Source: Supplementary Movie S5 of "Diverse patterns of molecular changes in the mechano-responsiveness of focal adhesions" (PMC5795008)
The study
The authors image four focal adhesion proteins at once in live rat embryonic fibroblasts (REF52), while reducing and restoring actomyosin contractility with the ROCK inhibitor Y-27632 (100 µM) and its washout.

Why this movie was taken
It is one of five movies (S1–S5) cited for compositional imaging; it appears to show one cell. Cells express TDmKate2-zyxin, mCitrine-FAK, TDmTFP-vinculin and TDmTagBFP-paxillin. The colours are not the fluorophores: each pixel is coloured by which of seven compositional signatures (A–G, relative levels of the four proteins) it was assigned to; the text does not say which colour is which signature. Black pixels were below threshold. Single panel, confocal, processed. The protocol is untreated, then two cycles of inhibitor addition and washout; a label at top right gives the phase. One frame every 2 min, clock from 00:00 to 02:28 (h:min). The length of the scale bar is not stated for this movie.

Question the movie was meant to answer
Do the composition, abundance and location of focal adhesions in the cell change when ROCK is inhibited and released, and is this similar across the cell and in both cycles?

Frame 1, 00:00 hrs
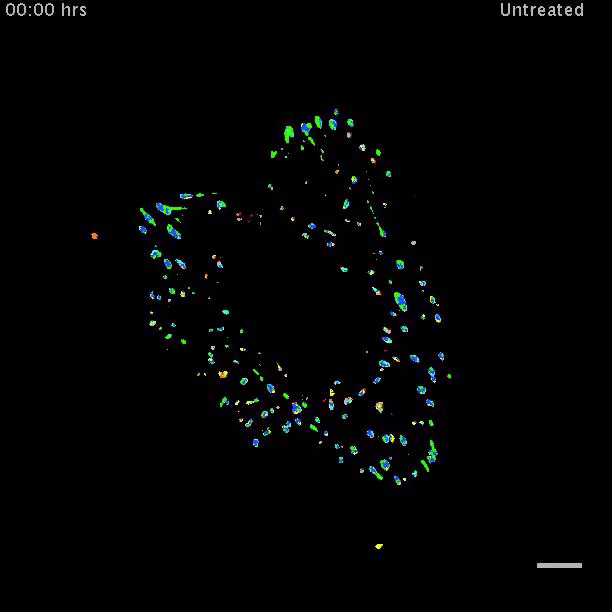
This REF52 fibroblast grips its substrate through focal adhesions, where integrins bind the matrix outside and, inside, a plaque containing paxillin, FAK, vinculin and zyxin couples them to actin. Myosin II pulls on the attached stress fibres. From other work, this tension enlarges adhesions, opens vinculin-binding sites in talin, and helps retain vinculin and zyxin, while paxillin and FAK can enter small, young adhesions under little load. ROCK sustains the tension by promoting myosin light-chain phosphorylation, directly and by inhibiting myosin phosphatase. Y-27632 will therefore test which assemblies need contractility, and washout whether they rebuild in the same places with the same composition.

Untreated, the cell holds well over a hundred separate adhesions in a broad peripheral band around a nearly adhesion-free centre, probably beneath the nucleus and cell body. The largest, often elongated plaques sit at the outer edge and corners, as expected where stress fibres anchor. Many are internally organised, with one signature filling the core and others the rim or one end; several small, inner adhesions have different mixtures. Thin tails run inward from a few plaques, perhaps zyxin along attached stress fibres, although the signatures cannot be matched to proteins here. Composition thus already varies within and between adhesions, consistent with a contractile cell; tension itself is not measured.

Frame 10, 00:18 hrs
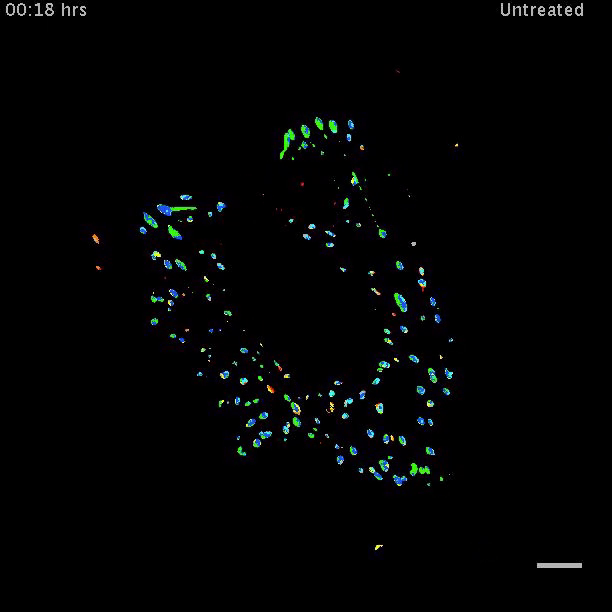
The untreated fibroblast keeps its overall adhesion pattern while individual plaques turn over, so steady contractility here means continuous renewal rather than a frozen set of contacts. Large plaques at the upper-left corner and along the right flank persist in place for the whole 18 minutes. Elsewhere the margin remodels: small adhesions along the right side of the upper lobe shrink or vanish, elongated plaques at the lower-right corner give way to a cluster further along that corner, and a new adhesion appears at the lower-left edge. This probably reflects local protrusion and retraction, though the membrane is not visible.

Composition also changes within lasting adhesions. One inner plaque below the adhesion-free centre switches signature progressively over several frames, while two others shift the opposite way. The four proteins can therefore exchange in different proportions, perhaps as adhesions mature or disassemble. Drug effects must exceed this local, unsynchronised baseline turnover.

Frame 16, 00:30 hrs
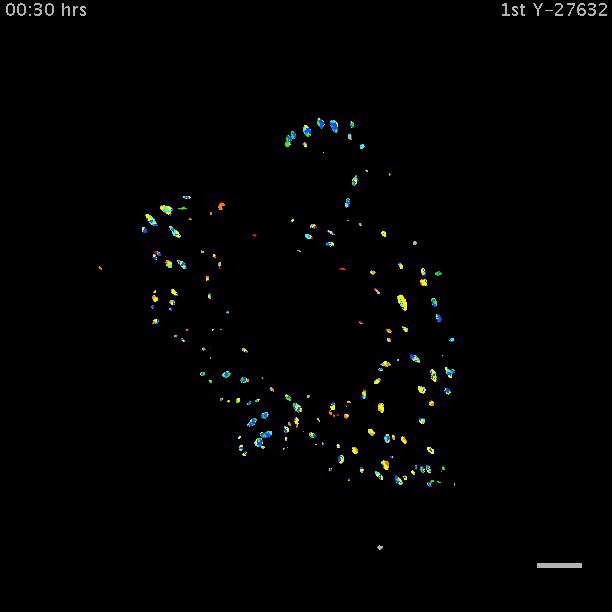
By the first frame labelled Y-27632, the fibroblast's adhesions are changing composition faster than they are disappearing. Total adhesion area is down by about 30%, but the number of adhesions by only about 10%. The big right-flank plaque stays in place and has lost about a third of its area, while its rim-and-core pattern has given way to a signature that was previously scarce. Many neighbours along the right flank and lower-right region do the same, whereas plaques in the upper lobe and lower-left region largely keep their former core signature, so the response is uneven across the cell. The inward tails and the rim signature they share shrink sharply, and many small inner adhesions drop below threshold. In other REF52 cells, Y-27632 disorders the adhesion-bound actin before plaque proteins fall much, and in HeLa cells zyxin is among the first to leave (PMC3767655), so lost zyxin is a plausible cause.

The rim signature was already falling at 00:26, under the untreated label, when total area had dropped by only about 4%; composition therefore led. In the study's four other cells the label appears at this same clock time, yet the shift begins anywhere from a few minutes before it to about two minutes after. The label is probably nominal, which makes spontaneous relaxation an unlikely explanation; bleaching remains possible.

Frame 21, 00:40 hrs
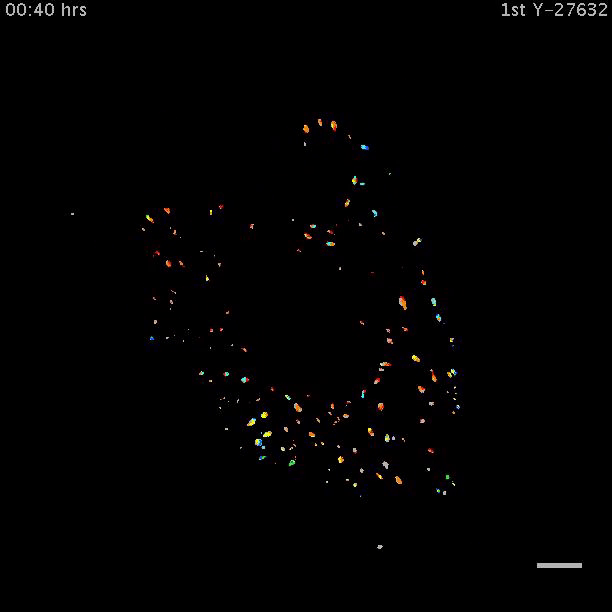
The relaxing fibroblast now dismantles its adhesions in place, and in steps rather than all at once. The large right-flank plaque has already lost its baseline signatures and passes through a second signature by 00:34, then gains patches of a third by 00:40, when it is down to about half its untreated area. Upper-lobe plaques follow the same order a few minutes later, and the lower-left cluster has only reached the first step. The unevenness I noted at 00:30 therefore looks largely like staggered timing of a shared response. Its ordered, cell-wide spread exceeds baseline turnover.

Such a sequence suggests that the proteins leave at different rates as myosin tension falls. In HeLa cells given a lower dose of Y-27632, zyxin leaves with a time constant of 7–8 min, paxillin of about 16 min, and FAK and vinculin of 25–28 min (PMC3767655). A similar order could produce these steps, although the signatures cannot be matched to proteins here; bleaching remains an alternative until washout. Most plaques shrink without sliding, and many on the left flank are nearly gone.

A few small adhesions with other signatures appear near the margin, including the lower-left edge and beside the upper lobe, so some assembly apparently continues at low contractility.

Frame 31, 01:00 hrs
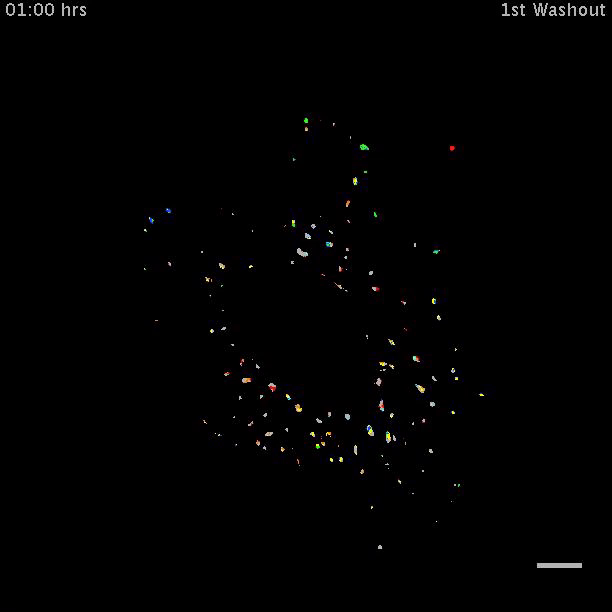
The relaxed fibroblast nears its sparsest adhesion state, about 100 adhesions with a third of the untreated area, while still assembling small contacts without full ROCK-driven tension. The lower-left cluster goes through the next compositional step by 00:46 and then largely disassembles, supporting the staggered shared sequence. The big right-flank plaque goes one step further, then shrinks to a remnant by 01:00.

Meanwhile, new adhesions form at the upper edge of the formerly empty centre from about 00:50, and short-lived ones come and go at the lower-left and lower-right margins. The marginal contacts carry signatures typical of untreated plaques, whereas the inner ones carry the one that dying plaques also converge on. In HeLa cells under Y-27632, new peripheral adhesions likewise resemble untreated ones except for lacking zyxin and VASP, while new central ones hold only a subset of plaque proteins (PMC3767655). Low tension thus permits assembly but probably not enlargement.

The last step of the dying sequence recedes before the washout label: its share more than halves between 00:54 and 00:58. From 00:54 the upper-left corner and upper lobe also show untreated-type signatures on small contacts. Early inhibitor removal could explain this if the label is late, but adhesion area has not recovered, so peripheral assembly at low tension remains possible.

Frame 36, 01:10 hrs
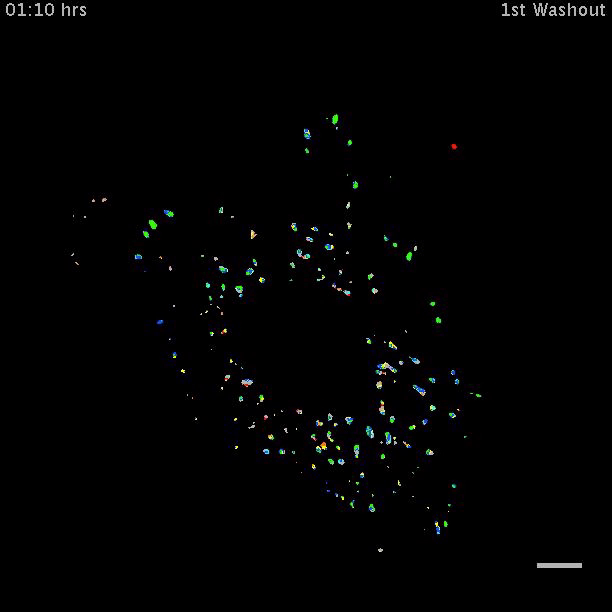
The fibroblast now rebuilds its adhesions, both on surviving remnants and at new sites. Loss continues to a minimum of about 95 adhesions at 01:02, when the upper-lobe tip fades to specks; recovery is sustained from about 01:04, and adhesion area rises from a third to about 60% of its untreated value by 01:10. Remnants on the right flank and below the centre shift signature over several frames while staying in place. Such gradual change makes a single focus jump unlikely, and the regained signal argues against bleaching as the main cause of loss.

As inhibitor leaves, ROCK probably restores myosin tension, and plaques re-recruit proteins such as vinculin and zyxin. The upper-left corner plaques enlarge, going from the untreated core signature at 01:00–01:02 to the untreated rim signature by 01:06–01:10. They do not pass back through the intermediate steps of the loss, so assembly is not simply disassembly in reverse. Inner adhesions remain small mixtures, and the lower-left inner cluster lags, losing some contacts by 01:10 just as a group appears between the upper-left corner and the centre.

New contacts also appear along the left flank and at the lower-right tip. Recovery is thus rapid but uneven, and not simply a restoration of the old sites.

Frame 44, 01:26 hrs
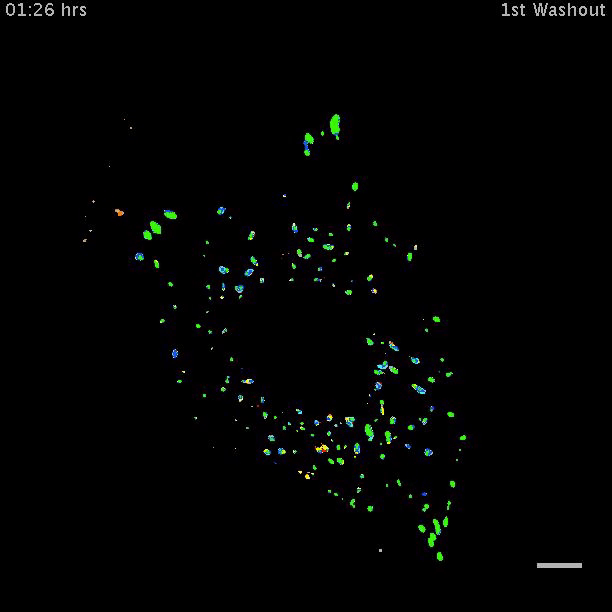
The fibroblast moves from scattered reassembly to maturing its adhesions, with the largest plaques at its corners. At the lower-right tip, the few contacts already there extend into a string between 01:12 and 01:16, which then grows into a cluster of elongated plaques. Those at the upper-lobe tip and upper-left corner also enlarge in place. All converge on the same dominant signature, formerly that of rims and tails, which spreads through many smaller peripheral adhesions too and now covers about half of all adhesion area, against under a third in the untreated cell. This suggests a shared rebuilding programme. Returning ROCK activity probably lets myosin load stress fibres anchored at these corners, stabilising plaques and retaining vinculin and zyxin, although tension is not measured.

Inner adhesions stay smaller and more mixed; one below the centre keeps a distinct composition throughout, and several along the upper lobe's right side shrink. The response is therefore position-dependent. Isolated spots beyond the upper-left edge stay small and lie where similar ones sat before treatment, so they may not belong to this cell. Adhesion area reaches about 80% of its untreated value, but the periphery remains further below its baseline than the interior, and the long inward tails have not returned, so recovery remains incomplete.

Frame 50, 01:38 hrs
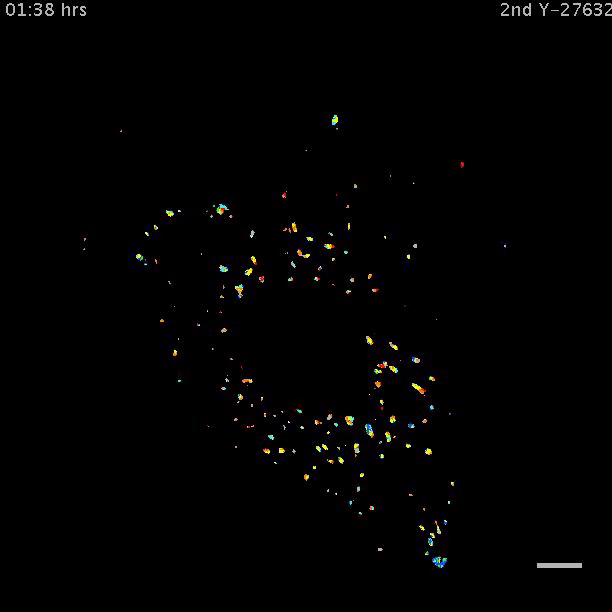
The fibroblast loses its rebuilt adhesions again, in the same stepwise way as in the first cycle: composition changes first, then plaques shrink where they sit. At the upper-left corner, plaques dominated by the washout signature pass through a second signature, the one that filled untreated cores, at 01:32–01:34 and a third by 01:36, and are remnants by 01:38. The larger upper-lobe tip plaque follows later, while many small inner adhesions have already moved on by 01:32. Falling myosin tension probably releases proteins in sequence, with big, well-stocked plaques taking longer. Inner adhesions around the empty centre change composition but largely persist, whereas contacts along the outer right flank mostly vanish, so loss is again heavier at the periphery.

The shift begins by 01:28–01:30, before the drug label, as in cycle one. This repetition makes coincidental relaxation less likely and imprecise labelling more likely. Meanwhile, the outermost plaque at the lower-right tip enlarges about threefold and an upper-left edge contact gains mixed material, again showing assembly during relaxation.

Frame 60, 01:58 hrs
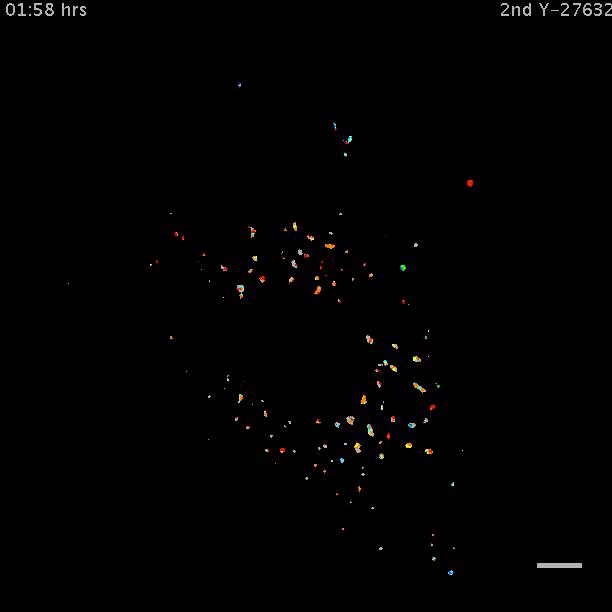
Under renewed ROCK inhibition, the fibroblast strips its periphery while keeping many inner contacts. The upper-left corner plaques and most left-flank contacts are gone or tiny by about 01:48, and the lower-right tip cluster breaks into small remnants by 01:42. Outer adhesion area falls to about a third or less of its 01:26 value by 01:54, while inner area stays above half; outer adhesions are probably the most dependent on stress-fibre load. Plaques around the empty centre mostly stay in place as their composition drifts gradually. By 01:48–01:54 the late-step signature, a fifth of the adhesion area at most in the first cycle, covers about a third, so these plaques spend longer at that step.

Assembly also continues: by 01:48 elongated adhesions appear at the upper and lower-right edges of the centre and last to 01:58. The first resembles cycle one, suggesting that low tension permits, or perhaps relocates, adhesion formation toward the cell interior.

Between 01:54 and 01:58 this late-step signature gives way almost cell-wide to other mixtures, and many small contacts drop out. The same signature receded at the same stage of the first cycle, also a few minutes before the washout label. That repetition fits early inhibitor removal with a late label better than a chance focus shift, although adhesion area is still falling.

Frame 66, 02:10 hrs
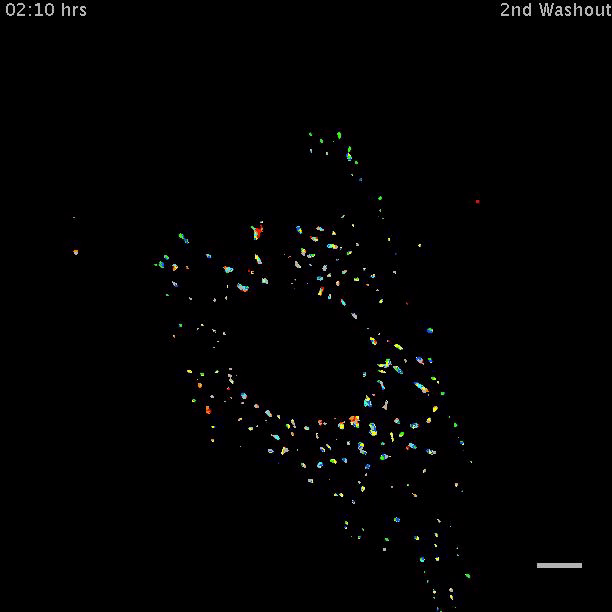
The fibroblast starts a second rebuilding phase, and sustained recovery again begins about four minutes after the washout label. Adhesions reach their minimum at 02:00, about 90, and few contacts are added through 02:02. From 02:04 surviving inner plaques shift signature while staying in place, and from 02:06 small adhesions multiply across the cell. By 02:10 there are about 170, as many as in the untreated cell, but smaller: together they cover just over 60% of the untreated area. This repeated delay probably reflects inhibitor leaving and ROCK reloading myosin, so that remnants re-recruit proteins while new contacts nucleate. The loss of the late-step signature deepened until 02:00 and then reversed only slightly, so in both cycles composition left the relaxed state several minutes before adhesion area recovered.

Location matters once more. Inner adhesions recover mainly on retained plaques, becoming finely mixed, and a few near the centre's edge keep a distinct composition. The stripped periphery restarts with tiny contacts at the upper-lobe tip, upper-left corner, right margin and lower-right tip. Many outermost ones share a signature that is rarer inside, suggesting a different assembly state. None has yet grown into the large corner plaques of the first recovery.

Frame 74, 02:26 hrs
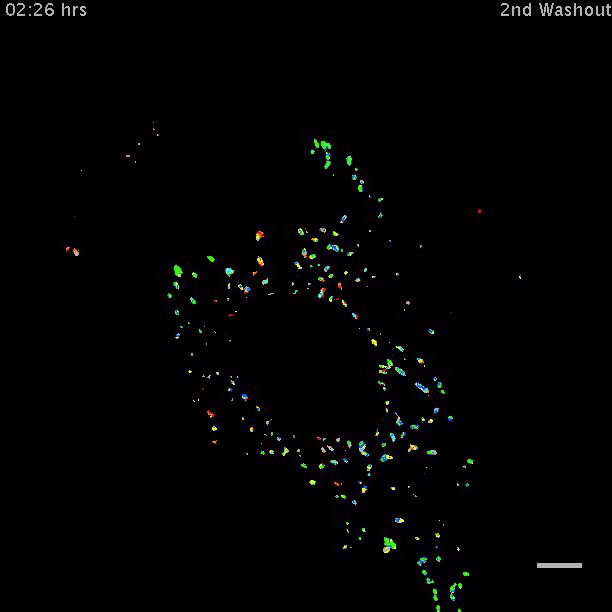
The fibroblast now matures adhesions at its corners again, in the same three regions as in the first recovery: the upper-lobe tip, upper-left corner and lower-right tip. The tiny contacts at the upper-lobe tip become a cluster of larger plaques by about 02:18–02:20, all converging on the signature the outermost contacts already carried. At the upper-left corner, an outer contact disappears by 02:20 while its inner neighbour enlarges in place, changing from a mixture to that signature by 02:26. A similar plaque grows from about 02:14–02:16 on the lower flank and becomes the largest in the cell. Corner stress fibres, reloaded by myosin, probably stabilise these plaques and drive the stepwise recruitment.

Inner adhesions remain small and mixed, so position again sets the response. The elongated right-flank plaque persists but changes composition, showing exchange without reassembly. Several contacts below the centre vanish only between 02:24 and 02:26; focus could explain such abrupt loss. The corners recover by region rather than by site: the upper-left one now sits further in, and the lower-right tip has extended out of the field, so its outermost contacts go uncounted. Adhesion number peaked near 195 at 02:14–02:16, above the untreated count, but area stays below 80% of baseline and the long inward tails remain absent, so the cell holds more, smaller adhesions.

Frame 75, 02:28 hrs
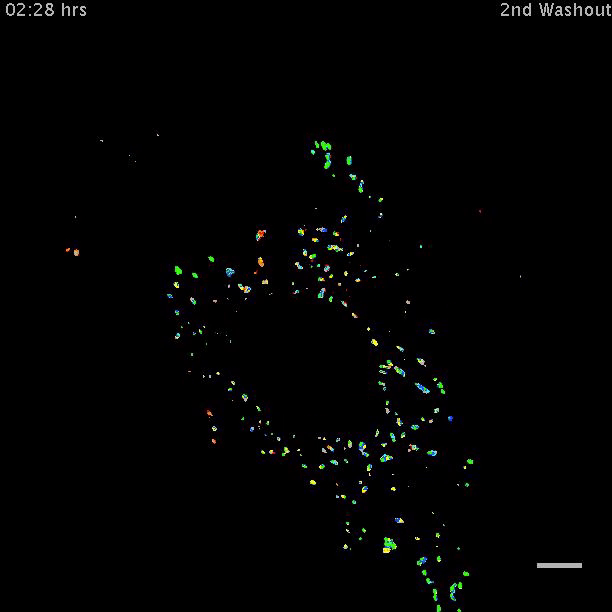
The fibroblast ends the movie still partway through its second recovery, with no new step in these two minutes. Its corner plaques at the upper-lobe tip, upper-left corner and lower-right tip stay in place and keep their shared dominant signature, consistent with adhesions stabilised by reloaded stress fibres. Around the centre, many small adhesions also hold position while their mixtures change slightly and a few faint contacts drop out. This could be protein exchange, but differences this small could equally come from noise in assigning signatures to small plaques.

Across both cycles, composition began to shift before large adhesions shrank, and washout rebuilt the biggest plaques at the corners. This fits contractility-dependent composition and growth, with position setting the response. The cycles were similar but not identical: relative to baseline, the periphery lost more adhesion area than the interior and regained less, ending at little more than half its untreated area, and the long inward tails never returned. Similar tails did re-form after washout in another cell of the study, so their absence here is not a general limit; more time, bleaching or lasting stress-fibre changes remain possible reasons.

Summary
This fibroblast grips the matrix through adhesions whose composition and size probably depend on myosin II tension sustained by ROCK. Untreated, about 160 adhesions turn over around an adhesion-free centre with steady total area until 00:24, and large peripheral plaques have one signature in the core and another at the rim. From about 00:26, just before the drug label, compositions shift in staggered steps and plaques shrink; contacts are sparsest at 01:02, about 95 with a third of the untreated area. Sustained recovery begins about 01:04, and by 01:26 area is back to about 80%, with large plaques at the upper-lobe tip, upper-left corner and lower-right tip. Loss recurs from about 01:28, stripping the periphery while many inner adhesions persist, to a second minimum of about 90 at 02:00. Recovery restarts about 02:04 with more numerous, smaller adhesions and is still partial at 02:28. In HeLa cells Y-27632 releases zyxin first, then paxillin, then FAK and vinculin (PMC3767655); a similar order could explain the steps, but is not resolved here.

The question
Largely answered for this cell. Composition, abundance and location all change with inhibition and release: compare 00:00 with 00:40, 01:26 with 01:58, and 01:58 with 02:28. The order of compositional change is broadly shared across the cell and both cycles, but timing and extent are not. Peripheral adhesions lose most and end furthest below baseline, though the corners make the largest new plaques; inner ones lose less, especially in the second cycle, and recover as small mixtures. Recovery uses the same three corner regions, not the same sites, and restores neither baseline patterning nor the inward tails. The study's four other cells also lose and regain adhesions in both cycles, so the response is not peculiar to this one. Their identical label times, with onsets from a few minutes before to about two after, suggest the labels are nominal. Unmatched signatures and the lack of a drug-free control prevent naming proteins or attributing every change to ROCK.

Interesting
1. The large plaques at 01:26 carry mostly the signature that formed rims and tails at 00:00, and few regain the former core. As they relax from 01:30 they pass briefly through that core signature, so core and rim may be neighbouring states of one loading sequence rather than fixed layers. The rim signature exceeds its baseline share strongly in this cell but not in all the others, which argues against a uniform bleaching effect. The pattern is clear, the cause uncertain. Test with calibrated intensities, longer washout and a drug-free control.

2. The adhesion-free centre shifts by about one scale-bar length toward the end of the cell that bears the extending lower-right tip, while the upper-left corner draws inward. A stationary speck outside the cell and some fixed inner plaques argue against stage drift. The cell body may be moving, which offers another explanation for the contacts that filled the old centre and weakens my low-tension relocation idea. I am moderately confident; test with nuclear and membrane labels.

3. A few inner adhesions at 02:28, beyond the centre's upper-left edge, resemble the relaxed state while their neighbours recover. Another cell of the study has inner adhesions of this kind even when untreated, so they may bear little load or be fibrillar-type adhesions. This is tentative; test with talin tension sensors, tensin and α5 integrin.

